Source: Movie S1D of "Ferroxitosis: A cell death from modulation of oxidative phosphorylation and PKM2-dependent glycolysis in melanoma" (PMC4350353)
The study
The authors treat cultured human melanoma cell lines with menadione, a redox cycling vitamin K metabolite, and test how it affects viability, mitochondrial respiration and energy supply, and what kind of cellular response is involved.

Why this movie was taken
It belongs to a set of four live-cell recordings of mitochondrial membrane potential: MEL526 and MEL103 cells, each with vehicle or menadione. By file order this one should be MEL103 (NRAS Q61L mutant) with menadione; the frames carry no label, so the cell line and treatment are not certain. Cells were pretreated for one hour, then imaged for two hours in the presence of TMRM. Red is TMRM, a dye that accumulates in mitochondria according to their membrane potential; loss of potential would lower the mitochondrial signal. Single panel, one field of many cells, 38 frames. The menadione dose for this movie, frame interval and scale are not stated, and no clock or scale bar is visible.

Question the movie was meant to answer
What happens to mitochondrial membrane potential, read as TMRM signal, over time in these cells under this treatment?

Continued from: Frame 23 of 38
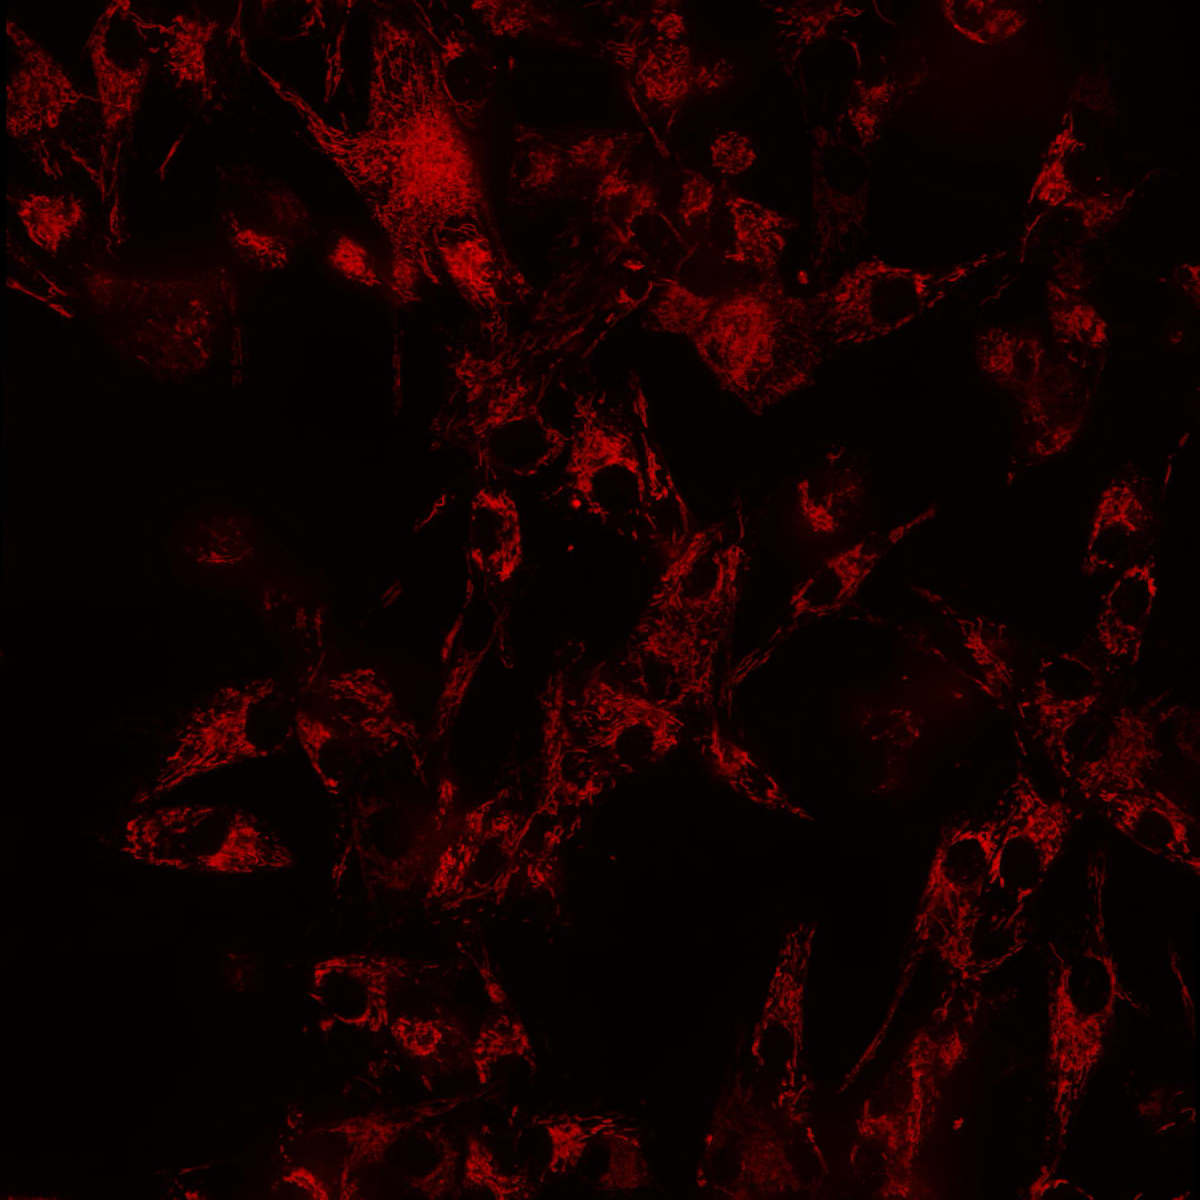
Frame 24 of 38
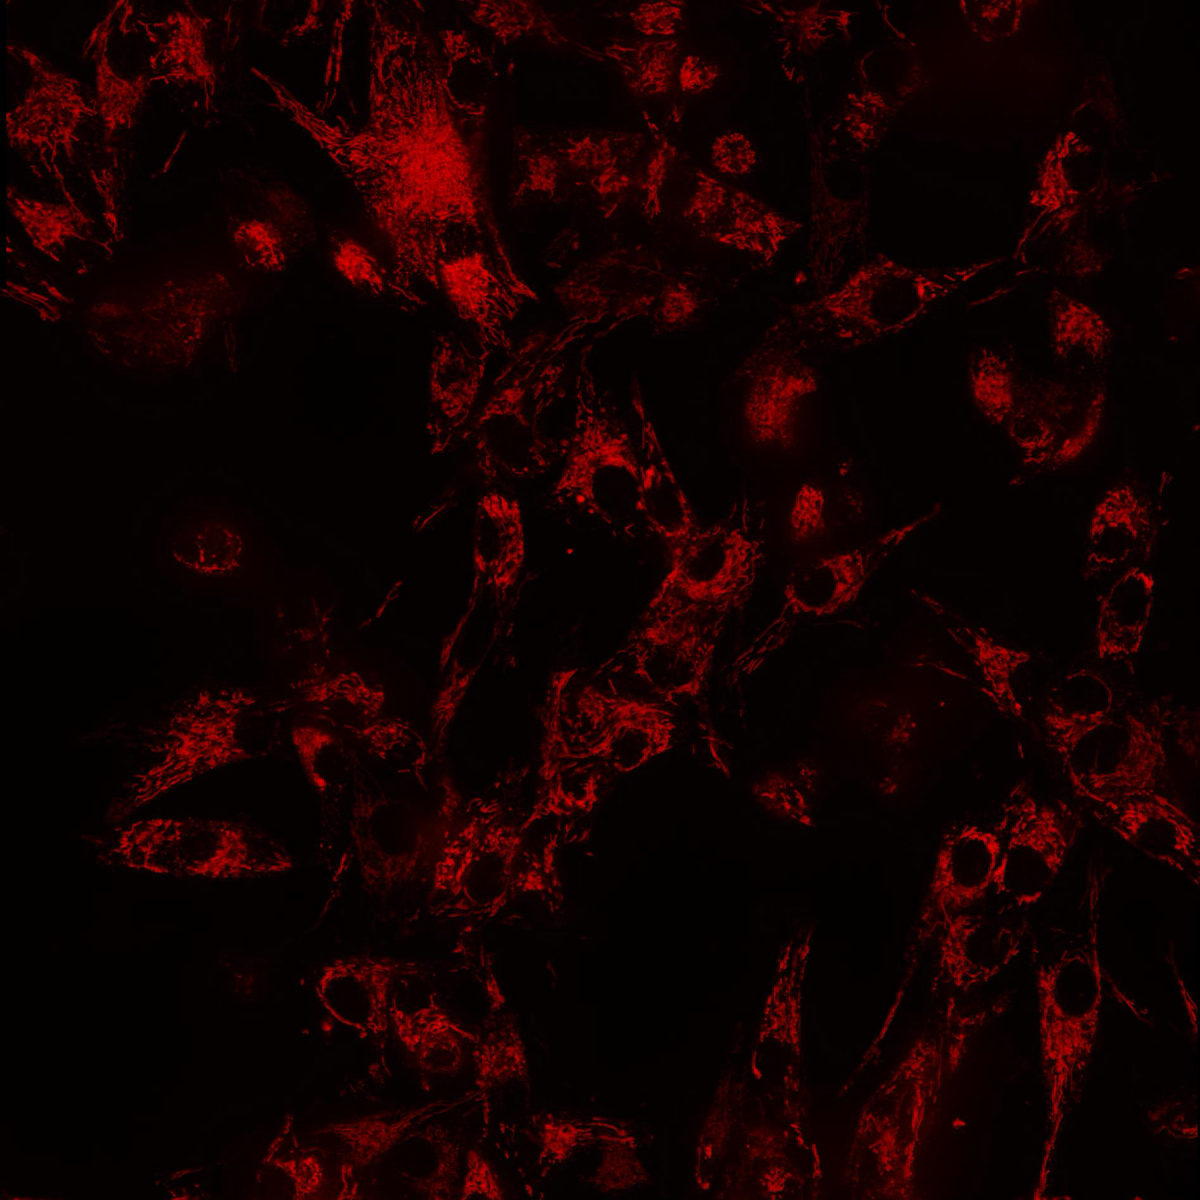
The melanoma mitochondria remain polarised while the cells around them rearrange: TMRM stays in distinct threads around clear nuclear outlines, with no shared dimming or general rise in cytosolic haze. The cells shift about as much in this one step as in six ordinary ones, and mitochondrial TMRM rises about 5%, several steps' worth, so recording time was probably skipped and the speed of these movements cannot be judged.

After its partial flattening, the cell in the upper centre has withdrawn its pointed lower margin and its link to neighbours on the left, becoming a small, hazy but still bright clump. It has probably contracted through actomyosin tension and weakened adhesion, from crawling, mitotic entry or stress, and its retained signal argues against full depolarisation. A slender cell between the central cluster and the large rounded cell has likewise pulled in its processes and become a compact, bright body.

Right of centre, the clustered mitochondria stay bright. The withdrawn body left of the central cluster now shows a sharper arc of mitochondria, which favours focus or rearrangement over voltage loss there. The large rounded cell farther right stays dim, its spots now in two groups, and is unresolved.

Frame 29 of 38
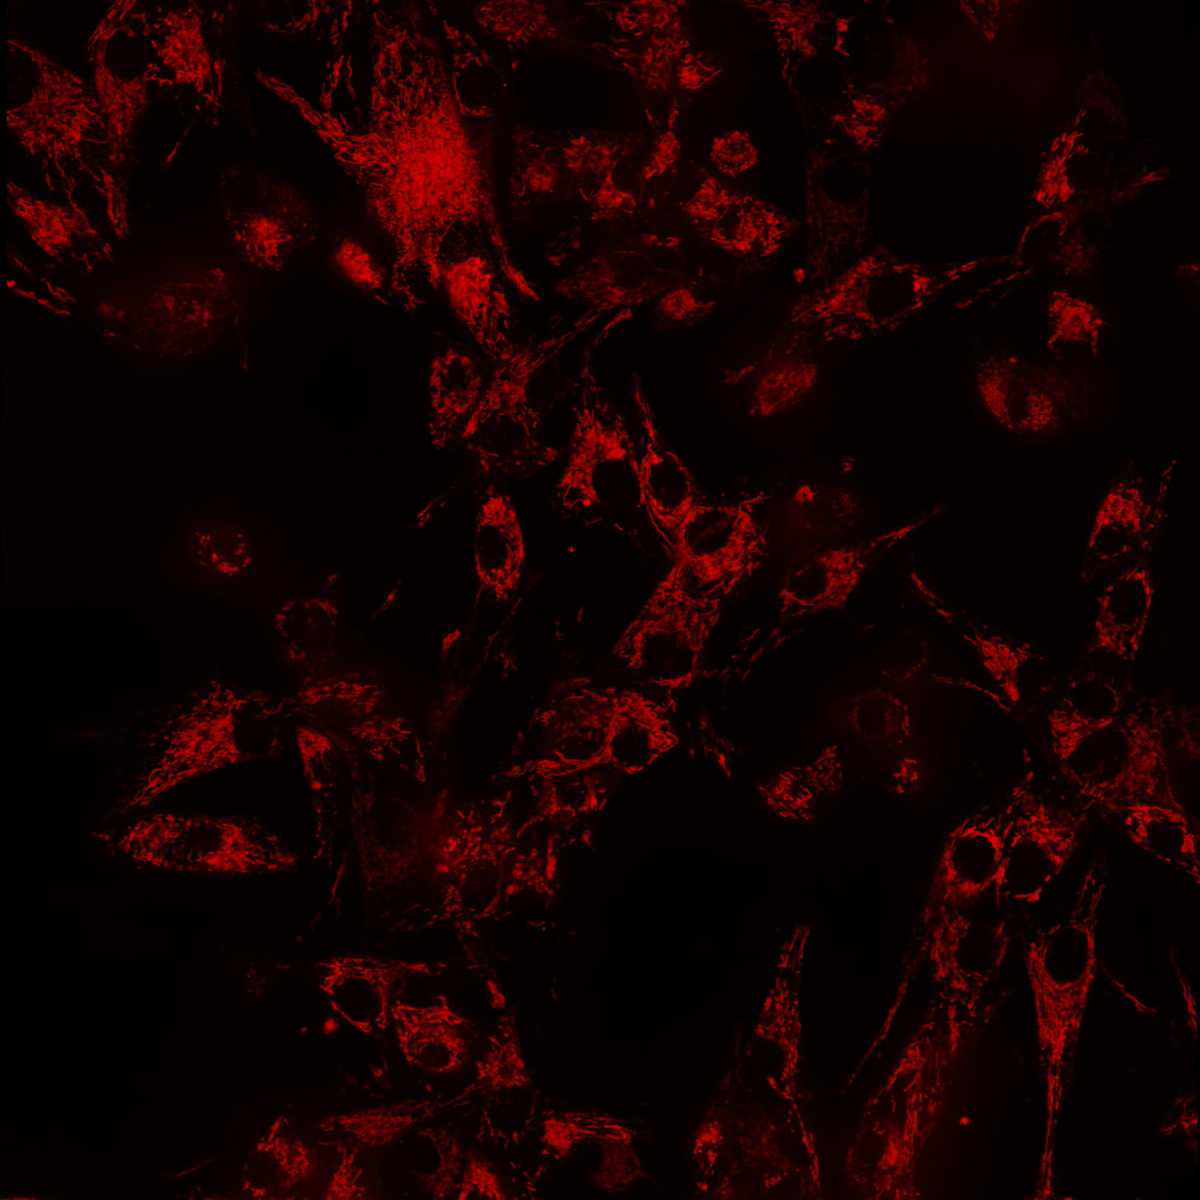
The mitochondria of the melanoma population still hold their potential: TMRM remains in sharp threads in the spread cells, with no shared fading or rise in cytosolic haze.

The large rounded cell farther right changes most tellingly. From its upper group of spots a ring of mitochondria emerges around an unstained centre, probably a nucleus, while its lower group becomes a separate small clump and a second faint ring appears beside it. These organelles therefore still hold some voltage, and focus or rearrangement fits better than lasting loss. Overlapping rounded cells coming apart, or a division, could produce several bodies; without a chromatin or membrane marker the two cannot be told apart. Its neighbour right of centre goes the other way, its bright cluster shrinking over several frames to a small clump in weak haze. That could be the cluster leaving focus or local depolarisation.

Shape changes continue with signal retained. The contracted upper-centre cell extends a thin process carrying mitochondria, suggesting partial respreading. At upper right, a curved cell draws its mitochondrial arc into a compact body, separating from the cell above. This looks like actomyosin-driven contraction and crawling, not culture-wide bioenergetic failure.

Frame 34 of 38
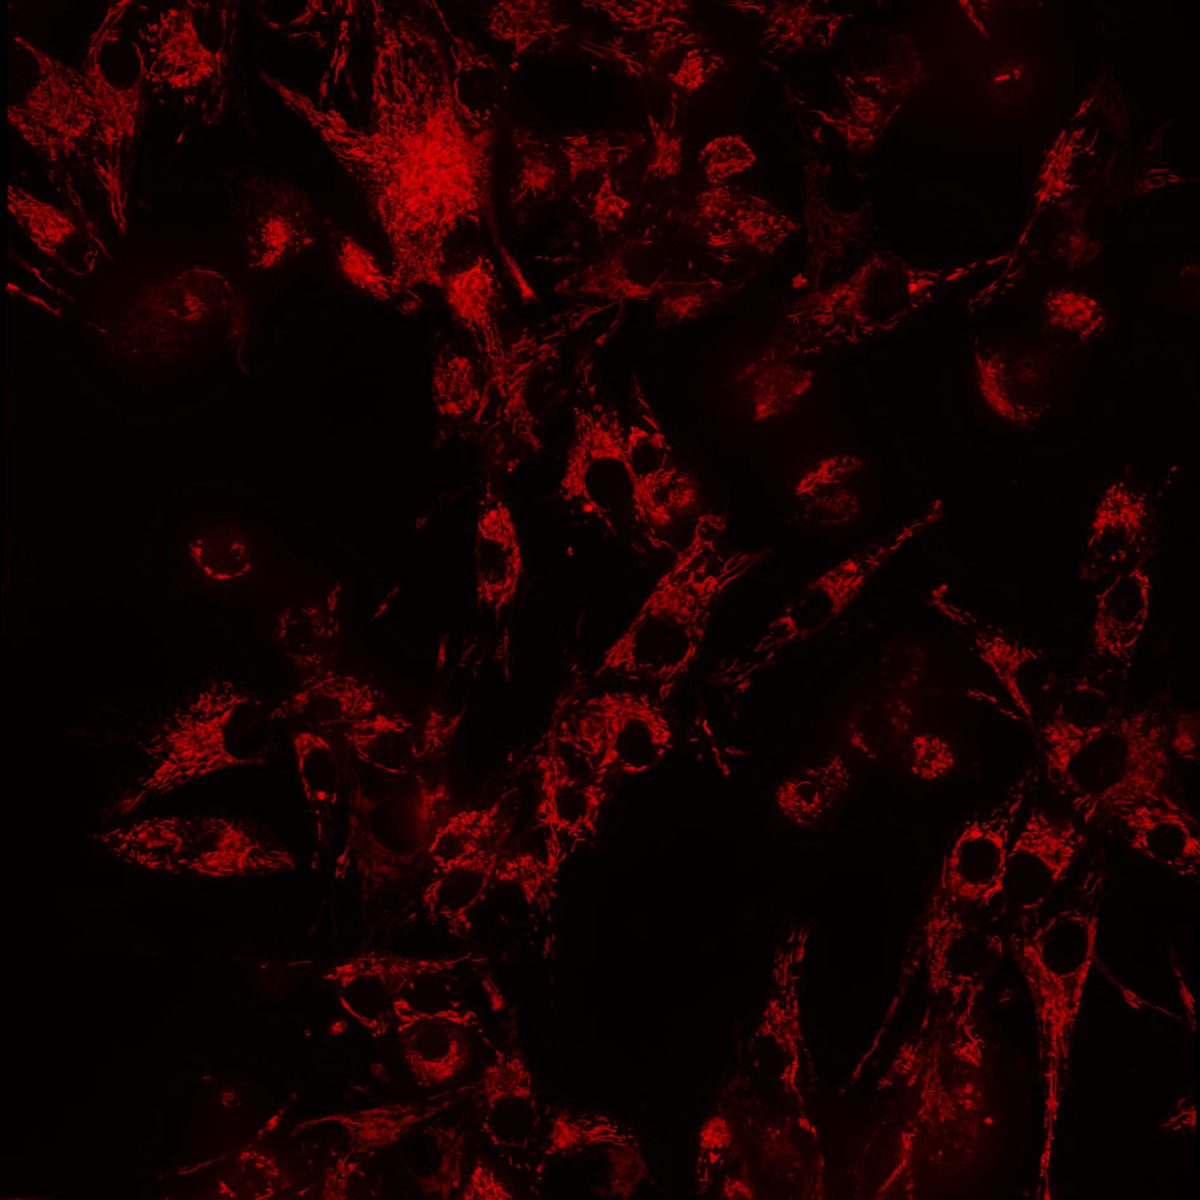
The mitochondria still hold their potential as the melanoma cells pull apart and re-form contacts: TMRM stays in sharp threads with no shared dimming or rise in cytosolic haze.

In the central cluster, one cell steadily withdraws from its lower neighbour over several frames, its mitochondria collapsing from a broad wrap around the nucleus into a compact group against the upper cells. The neighbour keeps a bright network ending in a point. To their right, another cell stretches into a thin spindle with mitochondria strung along both processes, probably by protrusion and microtubule-based transport. Such shape change costs ATP, though glycolysis could supply it.

Dimming proves reversible in two rounded cells. The one whose cluster had shrunk to a small clump regains a bright cap, and the compact cell at upper right fades by about a third at frames 31 and 32, then recovers much of its signal as a bright crescent by frame 34. Focus or rearrangement best explains both, although a brief depolarisation is possible. The large rounded cell farther right breaks its ring into faint spots, while the small body beside it brightens, so lasting depolarisation there remains unproven.

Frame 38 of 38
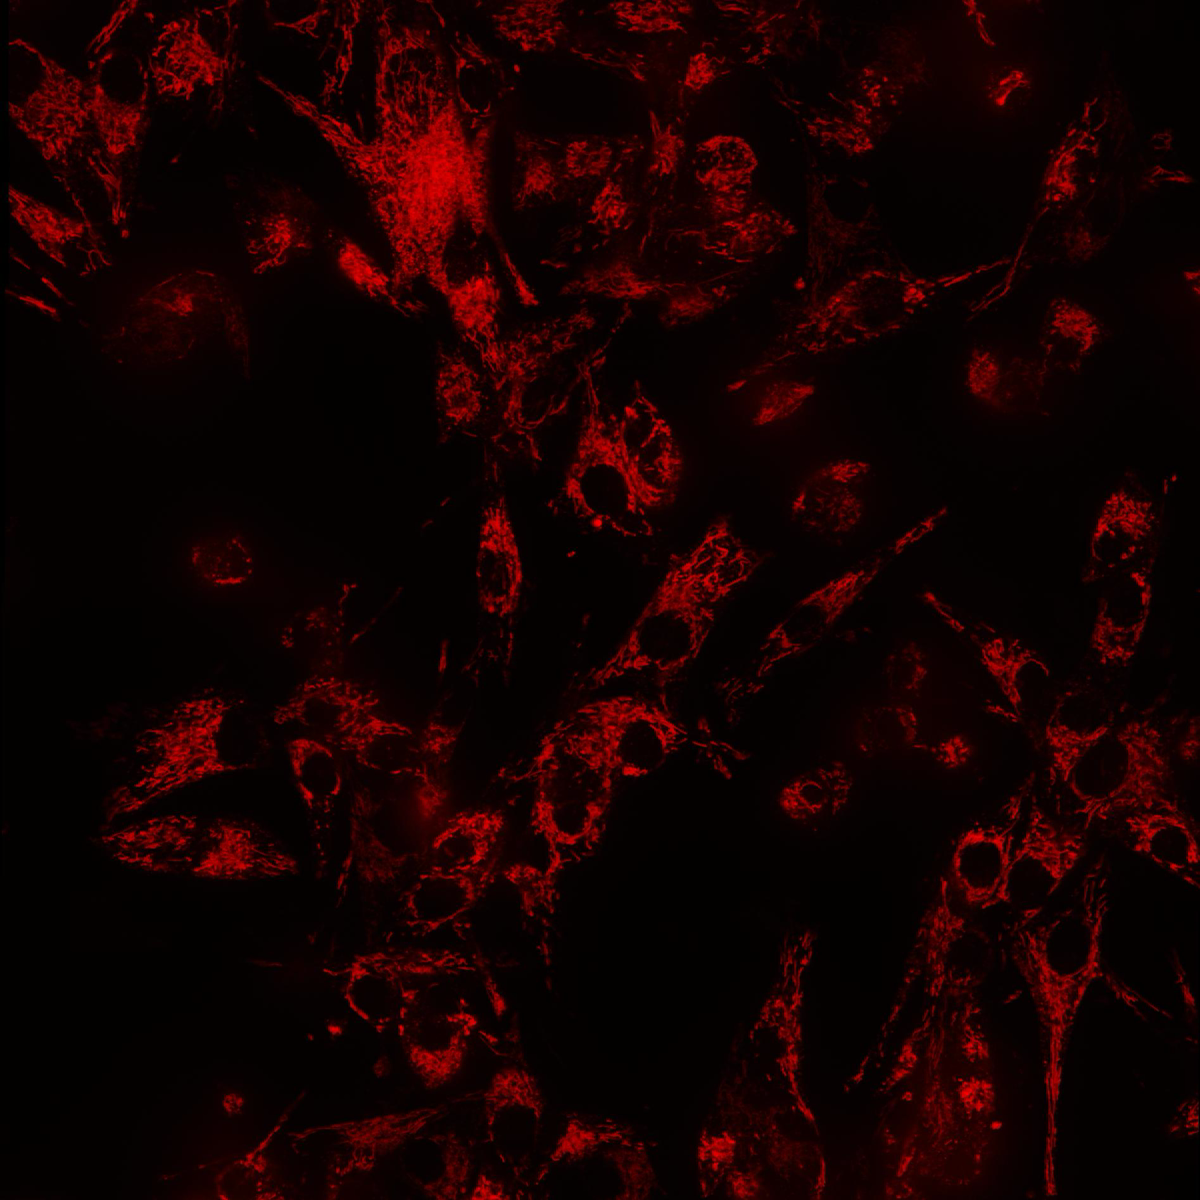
The melanoma mitochondria remain polarised to the end of the recording: TMRM still fills sharp, often long tubules in the spread cells, with no shared dimming, spill into the cytosol or general fragmentation, and its slow rise has nearly levelled off. The large rounded cell farther right, the main candidate for lasting depolarisation, gradually shows arcs of distinct but dim mitochondria around an unstained middle again, while its small bright neighbour shrinks to a clump. Repeated return of signal favours organelles moving through the focal plane over lasting voltage loss.

In the central pair, the smaller cell opens its clumped mitochondria into a broad mesh, probably as it respreads. The cell below now carries looped tubules in a blunt end. The nearby spindle keeps both processes, and a stretch of its upper one is nearly cleared of mitochondria, which gather in the cell body and toward the tip, probably by transport.

If this is the menadione recording, any redox stress has not caused culture-wide depolarisation during imaging. Modest loss before imaging remains possible, and retained potential does not prove normal respiration or ATP supply, since reversed ATP synthase can sustain it.

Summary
These melanoma cells keep a voltage across the inner mitochondrial membrane, and this draws TMRM into the matrix. The stated recording lasts two hours, but the interval is unknown and time was probably skipped between frames 23 and 24, and perhaps 4 and 5, so frame numbers are the safest clock. From frame 1 to frame 38, nearly all spread cells hold TMRM in threads and rods around unstained nuclei, with no shared dimming, spill into the cytosol or general fragmentation. Mitochondrial TMRM rises by about 40%, and haze between mitochondria rises no faster.

Meanwhile the cells crawl, contract and exchange contacts. The fan-shaped upper-centre cell compacts by frame 11, partly flattens by frame 23, then is a small, still-stained body by frame 24. The central cluster opens by frame 6, the broad body on its left comes apart abruptly at frames 19–20, and central cells rearrange again by frames 34–38. Actomyosin contraction and microtubule-based transport probably drive these changes. A few rounded cells dim, but several regain signal, which favours movement through the focal plane or rearrangement over lasting depolarisation.

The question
Mitochondrial membrane potential persists across the population, and the TMRM signal rises rather than falls. The probable vehicle recording of the same line rises by a similar amount (about 45%), including a step at the same frame, and its tubular mitochondria look alike. Neither a collapse nor a rise specific to treatment is therefore evident. Single-cell dimming, as in the large rounded cell right of centre (frames 6–23), is ambiguous, because some mitochondria reappear there in frames 28–29 and 38.

The movie clearly argues against culture-wide collapse during imaging. It cannot exclude a modest loss during the unseen first hour, because dye loading differs between dishes and one field per condition is not a calibrated comparison. Menadione is not harmless to the potential everywhere: a high dose collapsed it in hepatocytes from old rats but not young ones (PMC6406584). The filamentous mitochondria match the probable MEL103 vehicle movie better than the more granular MEL526 ones, but cell line and treatment still rest mainly on file order. Retained potential also does not establish normal respiration or ATP supply.

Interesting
The TMRM rise slows late and occurs in all four recordings, vehicle included, so continued dye loading is the likeliest cause. Warming of the dish could contribute, since TMRM signal in cells increases with temperature (PMC10627182). The rise is certain, its cause moderately so. It could hide a small drug effect. Pre-equilibrate dye and temperature, then calibrate with oligomycin and FCCP beside a potential-independent mitochondrial marker.

Some cells contract strongly while keeping TMRM, notably the upper-centre cell (frames 6–29). Rounded, still-stained cells also form in the probable vehicle movie, so such contraction need not be a menadione effect. Count these events in both treatments, with actin, focal-adhesion and DNA markers, and test a ROCK inhibitor.

The large rounded cell right of centre fades over frames 6–23, then its place is taken by a ring, a small clump and a second faint ring (frames 24–38). Overlapping cells moving through focus is likeliest; division or reversible depolarisation is possible. Confidence is low to moderate. Fast z-stacks with a chromatin and a second mitochondrial marker would separate them.

